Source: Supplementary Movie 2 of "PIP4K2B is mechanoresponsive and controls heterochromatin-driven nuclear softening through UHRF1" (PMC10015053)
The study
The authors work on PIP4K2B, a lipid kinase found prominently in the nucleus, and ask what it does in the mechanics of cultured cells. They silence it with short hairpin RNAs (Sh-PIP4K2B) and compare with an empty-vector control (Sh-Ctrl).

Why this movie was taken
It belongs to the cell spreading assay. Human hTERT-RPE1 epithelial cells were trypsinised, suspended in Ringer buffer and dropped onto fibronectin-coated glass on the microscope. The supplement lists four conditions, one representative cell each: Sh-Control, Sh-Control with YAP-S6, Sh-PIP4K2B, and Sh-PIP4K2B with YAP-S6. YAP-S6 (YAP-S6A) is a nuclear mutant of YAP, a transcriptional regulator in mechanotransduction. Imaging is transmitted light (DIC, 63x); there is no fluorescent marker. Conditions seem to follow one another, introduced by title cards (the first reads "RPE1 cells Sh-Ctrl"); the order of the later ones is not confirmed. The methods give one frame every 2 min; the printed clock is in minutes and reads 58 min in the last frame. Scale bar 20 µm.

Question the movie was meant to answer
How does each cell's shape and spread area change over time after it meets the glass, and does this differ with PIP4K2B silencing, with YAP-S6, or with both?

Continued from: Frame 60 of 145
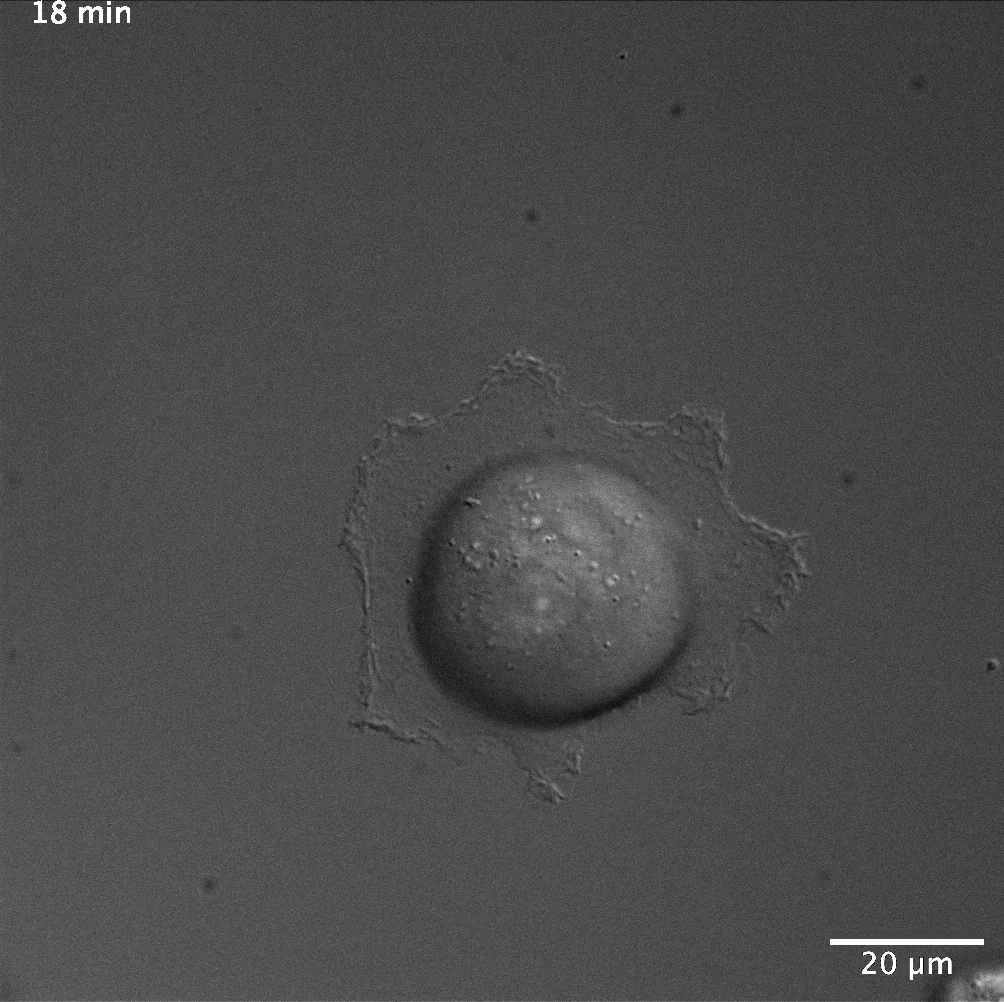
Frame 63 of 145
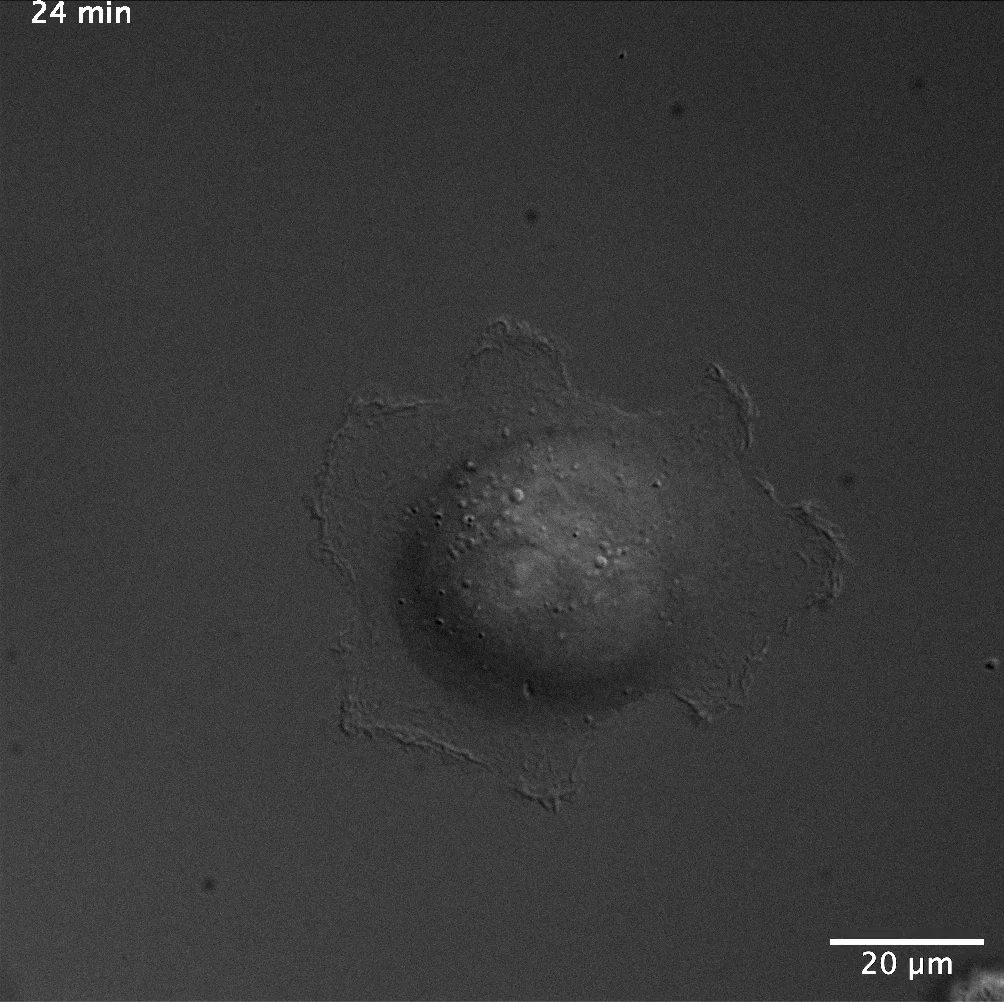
The YAP-overexpressing cell starts flattening its dome while its edge is still advancing. Between 18 and 24 minutes the body's border loses steepness unevenly: beside the largest lobe it grades into the lamella, while the opposite flank softens only partly and keeps a broad shaded slope. Granules move past the old border on that side, which suggests cytoplasm is flowing outward as the cortex yields or is pulled down by adhesion-anchored actomyosin. A focus shift may add some blur, but the margin stays sharp. Features resembling nucleoli become clearer inside, probably as the cell thins over the nucleus.

The cell widens from about 61 to 71 µm, reaching the control's plateau width, and its spread area grows by about a fifth. The largest lobe and opposite margin each gain about 5 µm and another lobe broadens into a fan, while two corners barely move, perhaps held by firmer adhesions.

In the control, most body broadening came after widening had stopped. Here the two overlap; extra YAP may have altered cortical tension or adhesion, but cell-to-cell variation could explain it too.

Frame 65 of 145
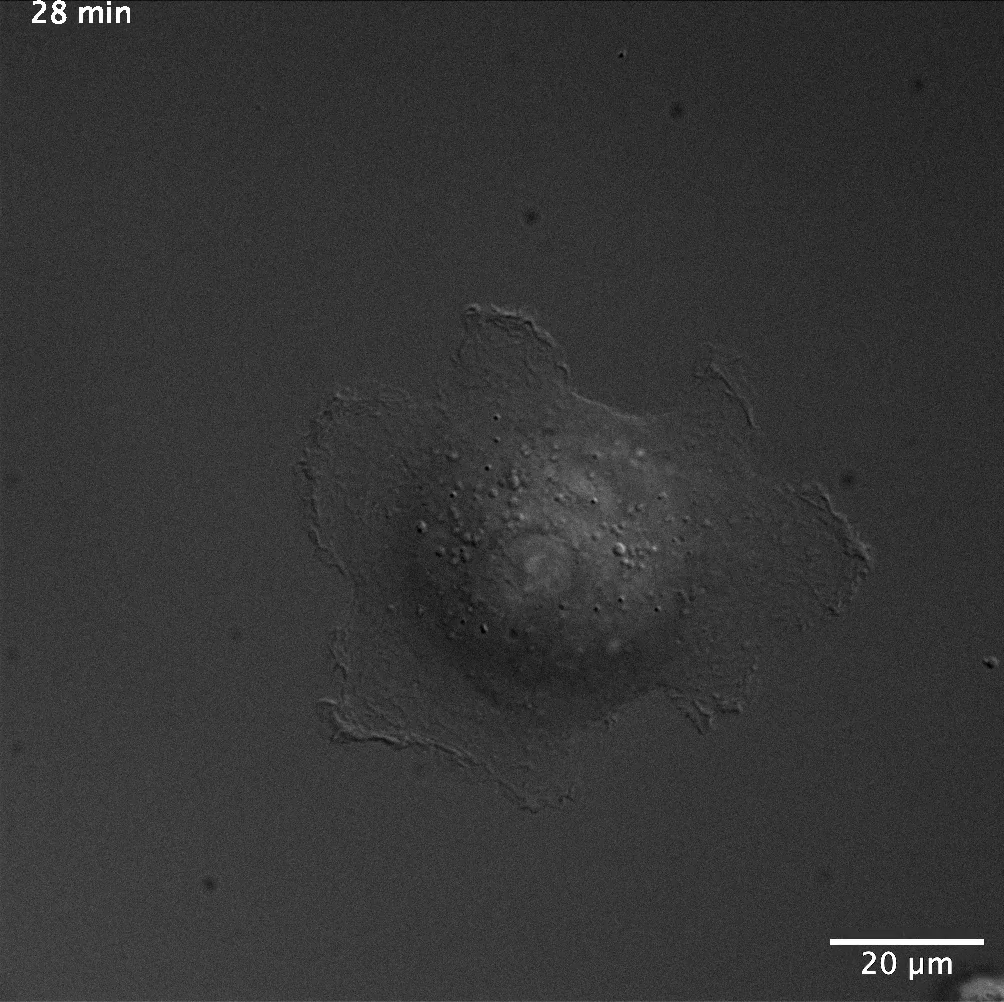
The YAP-overexpressing cell keeps flattening its thick centre while selected lobes still advance, so the two processes continue together. Between 24 and 28 minutes, the largest lobe moves out about 3 µm and two others about 2-3 µm, taking the width from about 71 to 75 µm, the control's maximum. The lowest tip barely moves, and area gain slows in the last 2 minutes. The margin between two lobes sharpens into a smooth concave arc, probably an actin bundle under tension between adhered lobes, where contractility balances protrusion.

The body's flanks flatten at different rates. The shoulder toward one advancing lobe briefly stands out at 26 minutes, then grades into the lamella by 28; the flank opposite the largest lobe becomes shallower but is still a visible slope, so the cortex probably yields unevenly. Different granules come into focus, consistent with thinning but also with refocusing. A rounded contour about 10 µm across emerges around the nucleolus-like feature, possibly the nuclear boundary, though nothing labels it.

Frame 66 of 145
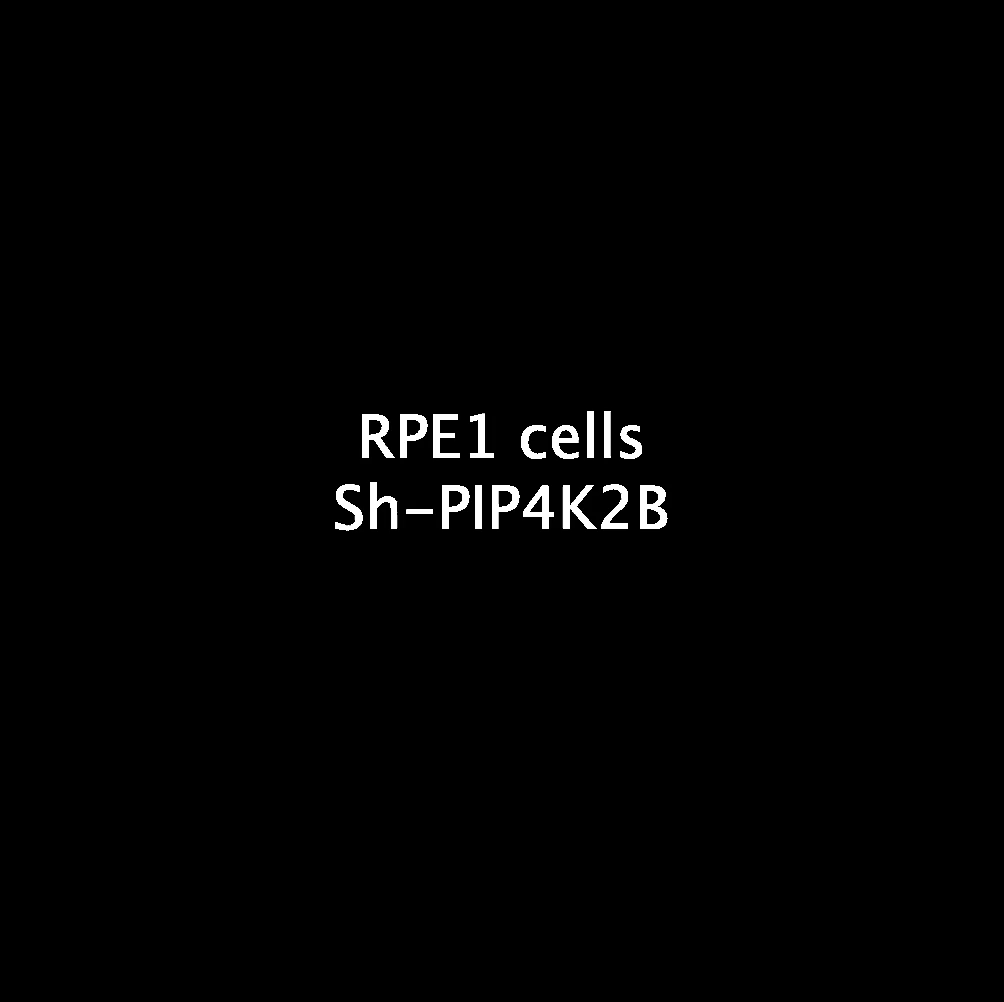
The movie moves to a cell depleted of PIP4K2B without added YAP; no cell is visible yet. The YAP-overexpressing recording stopped at 28 minutes, with the cell about 75 µm wide and some lobes still advancing, so its plateau is unknown and the final-area comparison I proposed cannot be made.

Because most cellular PI(4,5)P2 is made from PI4P by other kinases, losing PIP4K2B would be expected to raise PI5P more than to starve the cell of PI(4,5)P2. In other work, nuclear PI5P binds chromatin and transcription regulators such as ING2 and TAF3. Silencing also takes days, so this cell probably arrives with altered gene expression, and perhaps altered chromatin and nuclear mechanics, before touching fibronectin.

If that state lowers YAP activity or contractility, adhesions may mature poorly and the cell may spread less; a softer cortex could instead ease flattening. Its starting shape must be checked first, since the two earlier cells began at different stages.

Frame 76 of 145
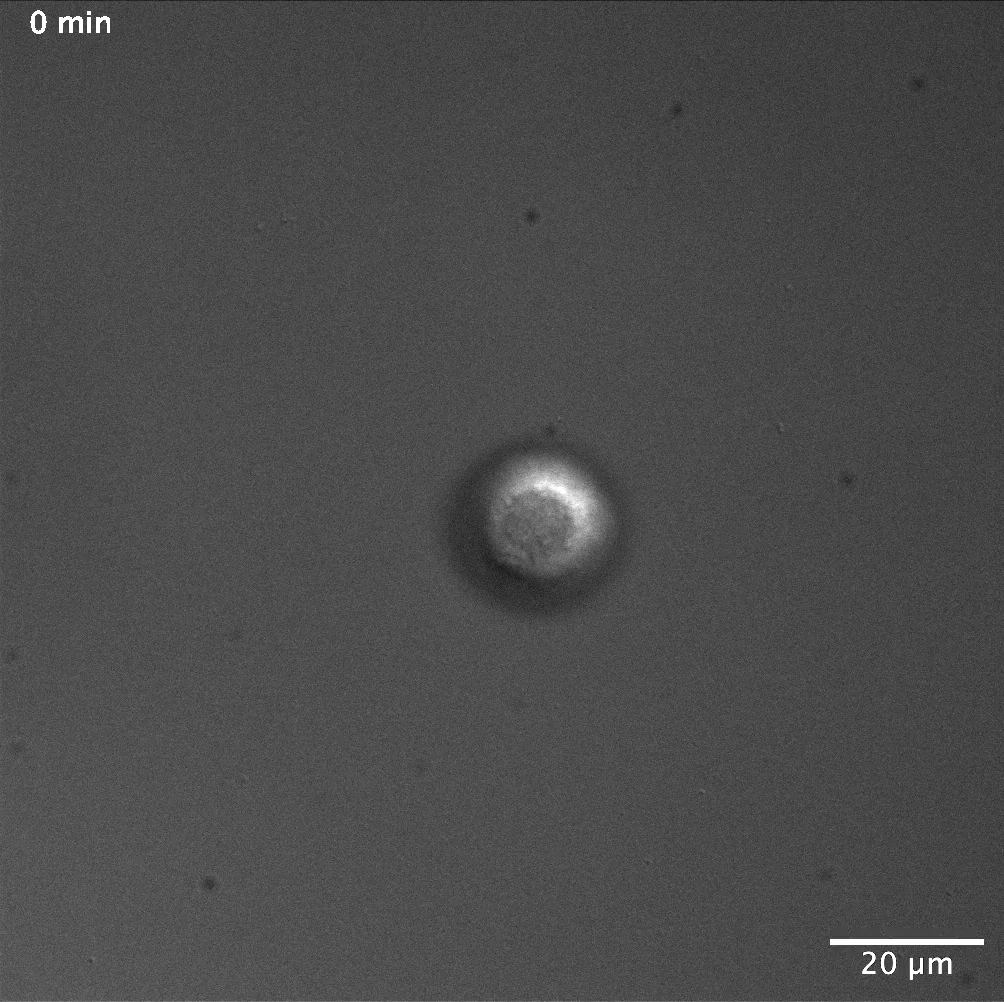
The PIP4K2B-silenced cell meets the glass almost perfectly round, with no lamella and no bleb in view. It can therefore still form an actomyosin cortex able to round it up, though roundness alone does not measure cortical tension. A finely rough patch about 10-11 µm wide is in focus, probably the underside near the fibronectin with folds or microvilli storing membrane. Whether integrins have engaged there cannot be seen.

This cell begins at a stage like the YAP-overexpressing cell and earlier than the control, so clock times match better with the former. However, it is clearly smaller: its bright part is about 16 µm across against 27, and its whole blurred outline about 23 µm. That could be chance, cell-cycle stage or an effect of silencing on growth; one cell cannot decide. A smaller cell has less membrane and cytoplasm to spread, so a smaller final area would not by itself show a spreading defect. Area relative to starting size, and the timing of lamella onset, will say more.

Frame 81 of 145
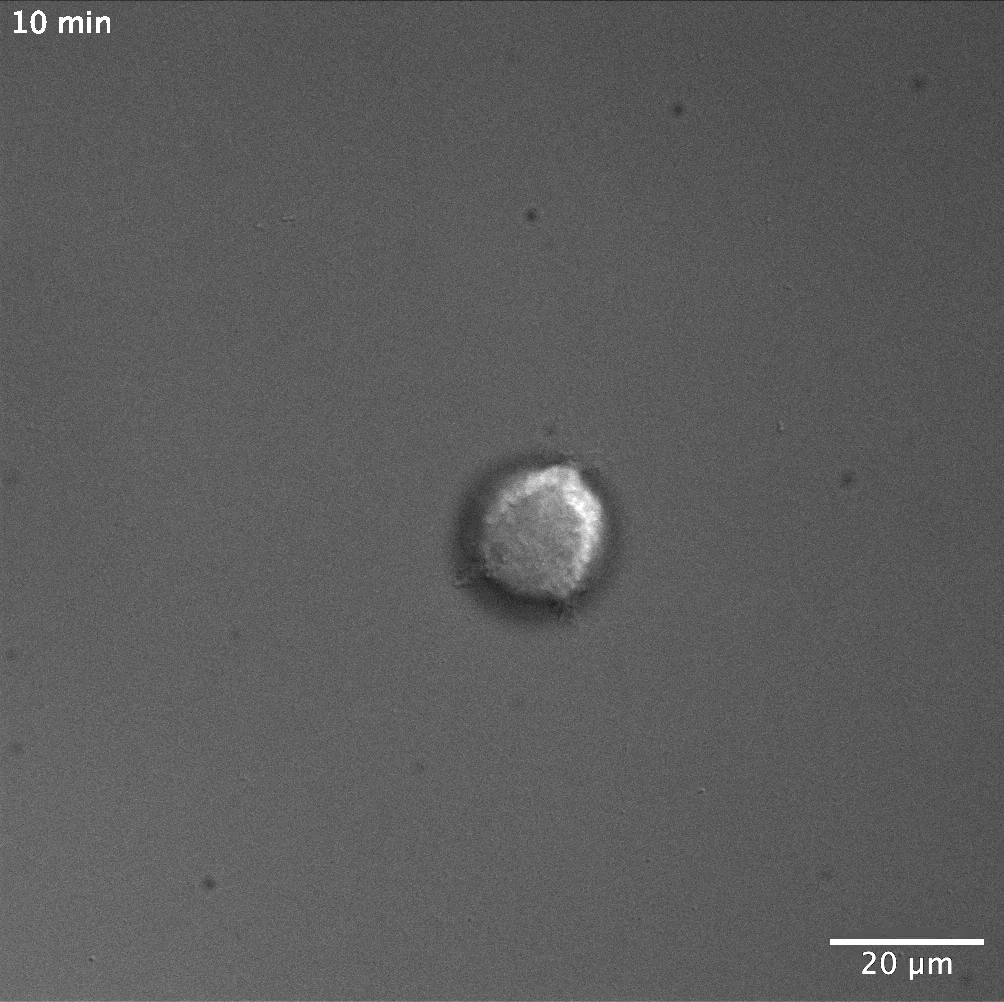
The PIP4K2B-silenced cell begins to grip the glass but does not yet spread. Its rough underside patch grows from about 10-11 to 13 µm, mostly in the first 4 minutes, probably as the rounded body settles and its contact zone widens, although refocusing may contribute. From 4-6 minutes small spikes appear at the base, and by 10 minutes frayed projections reach up to about 4 µm from three places around it. These are probably actin-rich filopodia or tiny lamellipodia testing fibronectin. No continuous lamella joins them, so protrusion starts locally without spreading around the edge.

The body only goes from about 16 to 16-18 µm, and its surface stays rough, suggesting its membrane folds remain largely unused. The YAP-overexpressing cell had smoothed by 4 minutes and reached 35-40 µm by 6-8, so this lag exceeds what smaller size alone would explain. Weak integrin-to-Rac signalling, fewer adhesion proteins or a resistant cortex could cause it, as could late contact or slow recovery from trypsin in this one cell.

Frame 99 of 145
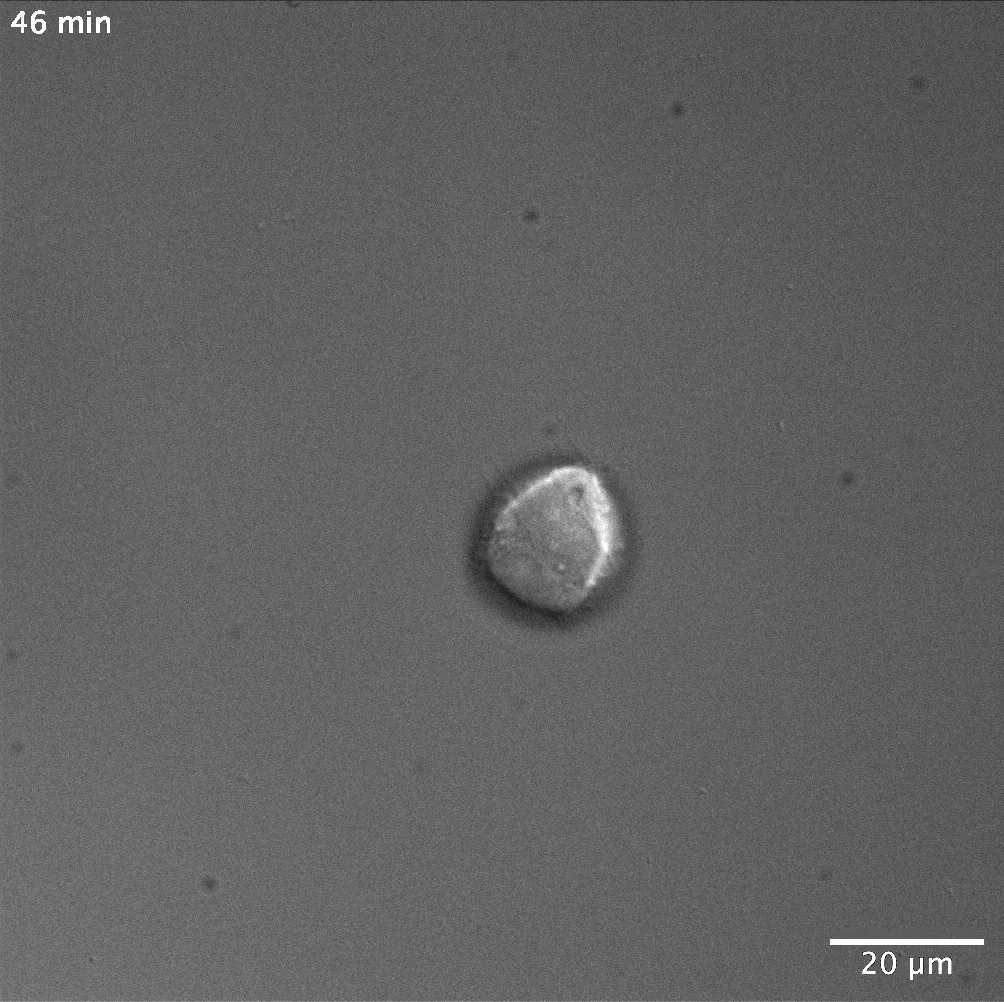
The PIP4K2B-silenced cell makes contact but does not turn it into spreading. From 10 to 28 minutes, its body grows from about 16 × 18 to 18 × 20 µm and becomes angular, with corners near the basal tufts, probably where local adhesions hold against cortical tension. One tuft lengthens to about 4-5 µm between 12 and 18 minutes, and from about 22 to 44 minutes fine hairs, which may be filopodia or retraction fibres, stand out along the upper shoulder. By 46 minutes the tufts have shrunk and the hairs thinned, one side corner has rounded while the lowest is only blunted, and the body is back to about 17 × 19 µm. Protrusion therefore starts repeatedly, yet no lamella ever joins the projections.

The surface becomes smoother, with a pit visible from about 12-14 minutes on. My earlier link between roughness and unused membrane was therefore too simple: smoothing occurs here almost without added footprint, though focus may contribute.

The 10-minute lag now looks like arrest rather than lateness, since the control was about 70 µm wide by this stage. Small size cannot explain a missing lamella. Protrusion probably fails to become self-sustaining, through weak adhesion-to-Rac signalling or excess cortical tension; poor viability in this one cell remains possible.

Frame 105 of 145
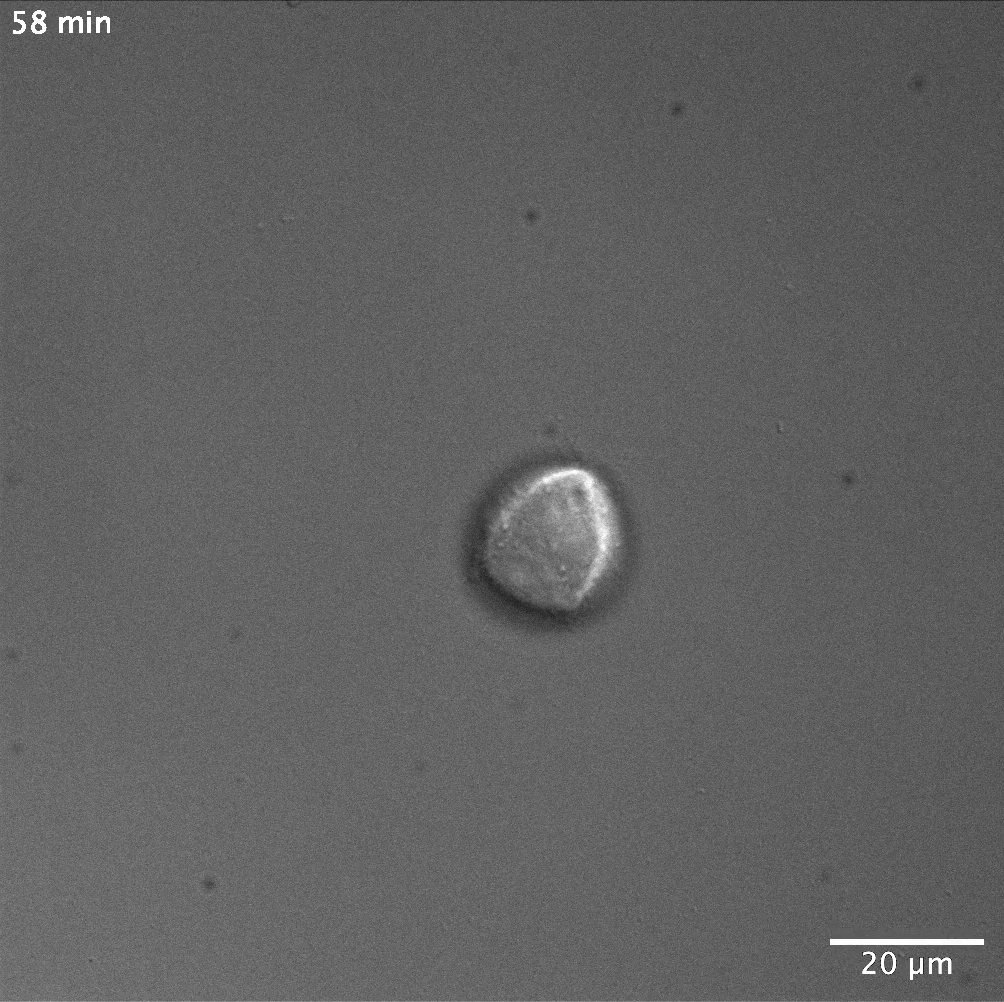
The PIP4K2B-silenced cell stays arrested in early attachment. From 46 to 58 minutes its body remains about 16 × 18.5 µm and never forms a lamella, ending little larger than it began. The control ended about 70 µm wide, so no late spreading closes the gap within the hour. In the same study's companion movie, two other silenced cells, about 17-20 µm across, also stay round for 29 minutes, so this cell is not a lone failure.

The cell keeps its place on the glass and a few short basal projections, so it is probably held by small adhesions that do not trigger sustained actin growth. The fine hairs on one shoulder fade, probably by retraction or loss of focus. The corner at the lower end persists, and the steady, angular outline suggests that cortical tension and a few attachments are in balance. In other epithelial cells kept from adhering, cortical tension stays high and the early drop in tension that precedes spreading does not occur (PMC3728925); a similar failure is possible here, though tension was not measured.

Granules along one flank stand out more while the pit becomes less distinct, probably a small surface or focus change. The cell does not visibly bleb, swell or break up, which argues against overt death but does not prove normal viability.

